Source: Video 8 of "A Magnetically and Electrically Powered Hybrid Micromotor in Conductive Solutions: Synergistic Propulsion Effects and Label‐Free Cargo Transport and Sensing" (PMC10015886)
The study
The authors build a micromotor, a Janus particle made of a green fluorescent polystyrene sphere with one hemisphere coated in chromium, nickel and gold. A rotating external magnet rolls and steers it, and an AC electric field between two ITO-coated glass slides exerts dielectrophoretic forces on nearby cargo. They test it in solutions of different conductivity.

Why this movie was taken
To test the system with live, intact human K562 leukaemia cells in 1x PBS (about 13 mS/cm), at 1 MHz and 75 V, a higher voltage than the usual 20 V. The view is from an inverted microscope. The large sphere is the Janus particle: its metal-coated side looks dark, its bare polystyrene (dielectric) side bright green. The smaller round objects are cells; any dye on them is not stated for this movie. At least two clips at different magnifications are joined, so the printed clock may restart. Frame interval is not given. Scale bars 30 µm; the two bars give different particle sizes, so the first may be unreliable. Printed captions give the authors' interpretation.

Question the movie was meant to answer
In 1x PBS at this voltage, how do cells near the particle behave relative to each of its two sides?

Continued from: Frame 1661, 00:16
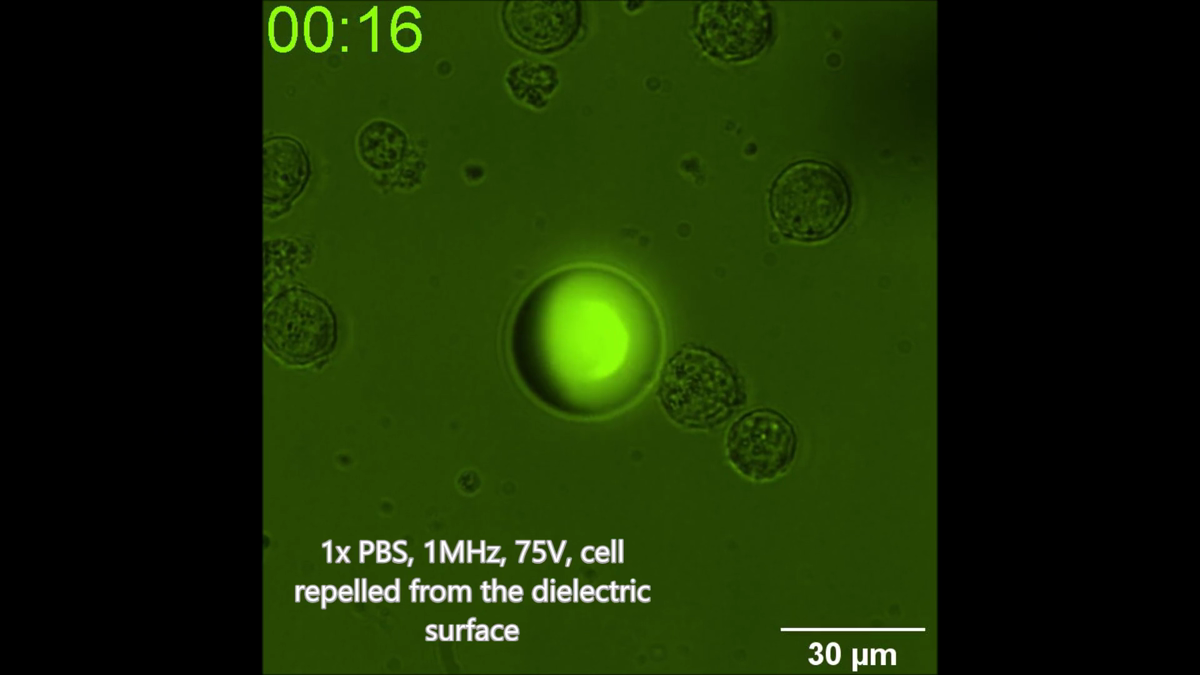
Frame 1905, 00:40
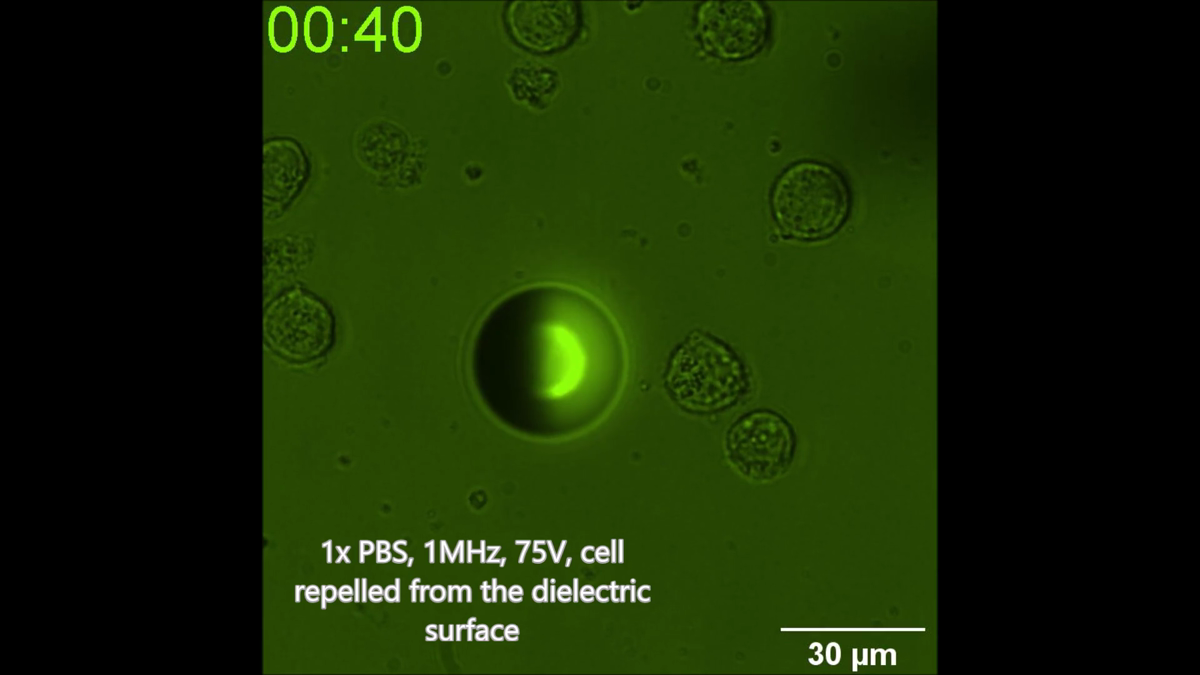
The nearer K562 cell now stands clear of the bare polystyrene, but most of the separation comes from the Janus particle moving. By 00:20 the particle rolls about 16 µm away and the cell shifts 2–3 µm after it, probably through wake flow or brief membrane drag, opposite to repulsion. When the particle returns by 00:24, polystyrene facing the cell, the cell moves about 2 µm outward. Repulsion would do this, but so did displaced fluid in the unpowered test.

From 00:24 to 00:30 the particle retreats slowly metal-first and the gap widens from about 2 to 5–6 µm, while the cell creeps up to 1 µm after it, not away. The particle then rests about four seconds with its boundary tilted, arguing against firm electrical alignment. From 00:34 to 00:40 it rolls past the cell about 10 µm one way, some 27 µm the other, and partly back, ending about 8 µm clear. The cell dips about 1.5 µm along the particle's path and returns with it, as dragged fluid would move it.

Dielectrophoretic repulsion acts on both bodies, so a lightly anchored cell could make the particle yield instead; magnetic steering explains the motion at least as well. The cell's shifts show its attachment is looser than I suggested, while its partner stays put. Its outline is now more angular, perhaps from rotation or tethering, without visible rupture.

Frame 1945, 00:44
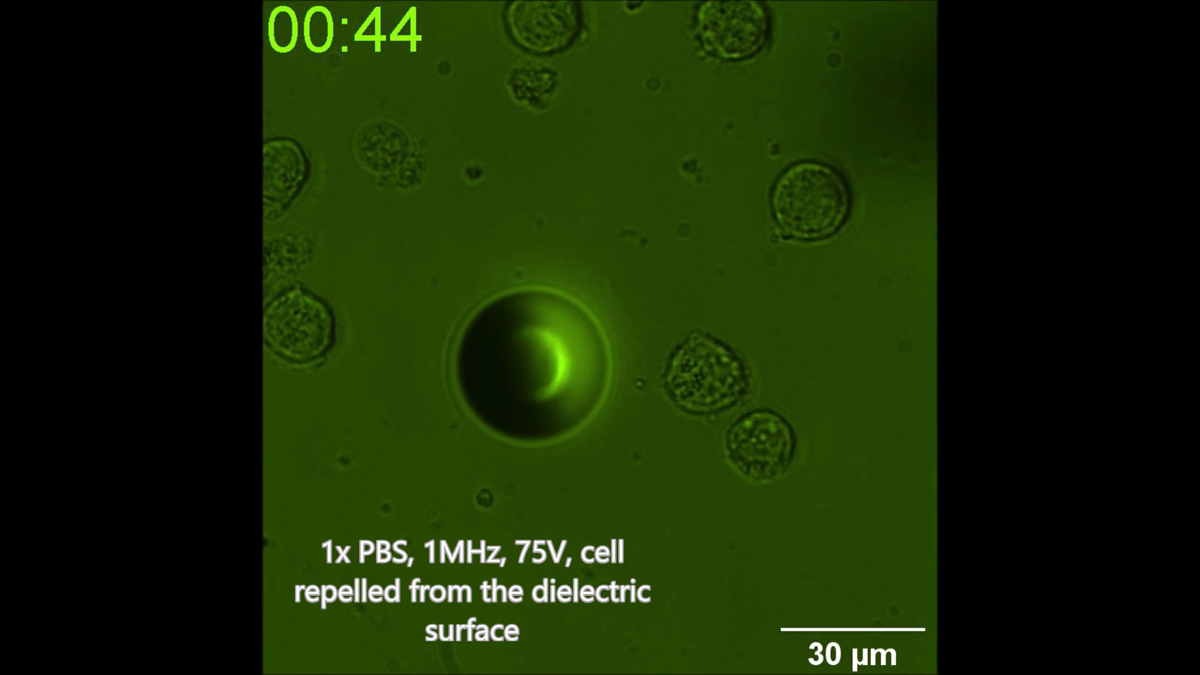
The granular K562 cell and its partner stay put, so the widening gap, from about 8 to 11 µm, comes entirely from the Janus particle. It retreats metal-first at a slow, steady pace, about 3 µm in four seconds, and the cell's centre and angular outline do not measurably change. The cell's stillness is not evidence against the captioned repulsion, because dielectrophoretic force falls steeply with distance and weak attachment to the glass may suffice to hold the cell. It does mean this interval shows no cell being pushed.

As the particle retreats, its metal spreads across the underside and the bare polystyrene narrows, by roughly the amount expected if it rolls on the glass. That favours magnetic rolling over recoil from the cell or field-driven, metal-forward propulsion, either of which should leave an aligned boundary upright.

A tiny fragment in the gap creeps about 1 µm after the particle, probably in its wake. Its small volume would make it a poor sensor of repulsion.

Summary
Intact K562 cells in 1x PBS have insulating membranes around a cytoplasm that probably polarises less than the medium at 1 MHz. Negative dielectrophoresis should therefore push them toward weak field, expected beside the Janus particle's metal and away from beside its polystyrene.

In the first clip, nearby cells stayed free until the particle reached one by 01:04. That cell then travelled with it for nearly four particle diameters, mostly at 01:36–01:56, partly trailing behind, where it could not simply be pushed. With the field off by caption, the same cell circled the turning particle around 02:58, apparently over the top and then under it. It followed until 03:26, probably passed over the particle again, and was clearly separate by 03:35.

In the second clip, another cell touched the metal repeatedly and was left behind each time (00:24, 00:42, 00:55); the first test was captioned as field-off, and the field was probably off in the others.

In the third clip, a granular pair stayed mostly still beside polystyrene, while the particle's own movements opened most of the gap (00:24–00:44). Magnetic rolling explains much of that movement.

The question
The movie answers this partly. On the metal side, the ride ending at 02:06, set against the cell left behind at 00:24, 00:42 and 00:55, gives modest support for trapping by negative dielectrophoresis. It is not conclusive: the comparison uses different cells, switch-on is never visible, and the very cell that was carried also stayed with the unpowered particle, so adhesion or swirling flow can couple a cell to it.

On the dielectric side, repulsion is not clearly shown. The granular cell barely moved through 00:16 of the third clip. Its roughly 2 µm outward step by 00:24 resembles flow displacement without a field, it crept slightly after the retreating particle by 00:30, and the later gap came from particle motion. The outward shift of a cell during the first clip's transport is equally ambiguous.

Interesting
Cells differed in how they left the particle: one circled and followed it through the captioned field-off period, whereas another was repeatedly left behind. Membrane stickiness, contact history or residual field could explain this. I am confident of the difference, not its cause. Repeated field-on and field-off pulls on the same cell, with passivated particles, would test it.

In the second clip a ragged body regained its shape and place after the particle rolled onto it and back, while the intact cell was displaced by passing flow. Such bodies are probably dying cells or fragments stuck to the glass. Viability dye, annexin V and non-adhesive glass would help, and could show whether the granular pair's condition weakened its dielectrophoretic response.

The pointed, granular cell of the first clip kept its outline and the small bodies at its edge from the first seconds to 03:45. It was therefore probably already unhealthy or blebbing, and nothing here shows new field damage, though this view would miss a leaky membrane. Propidium iodide and membrane imaging with matched unpowered controls, followed by regrowth, would test for that.

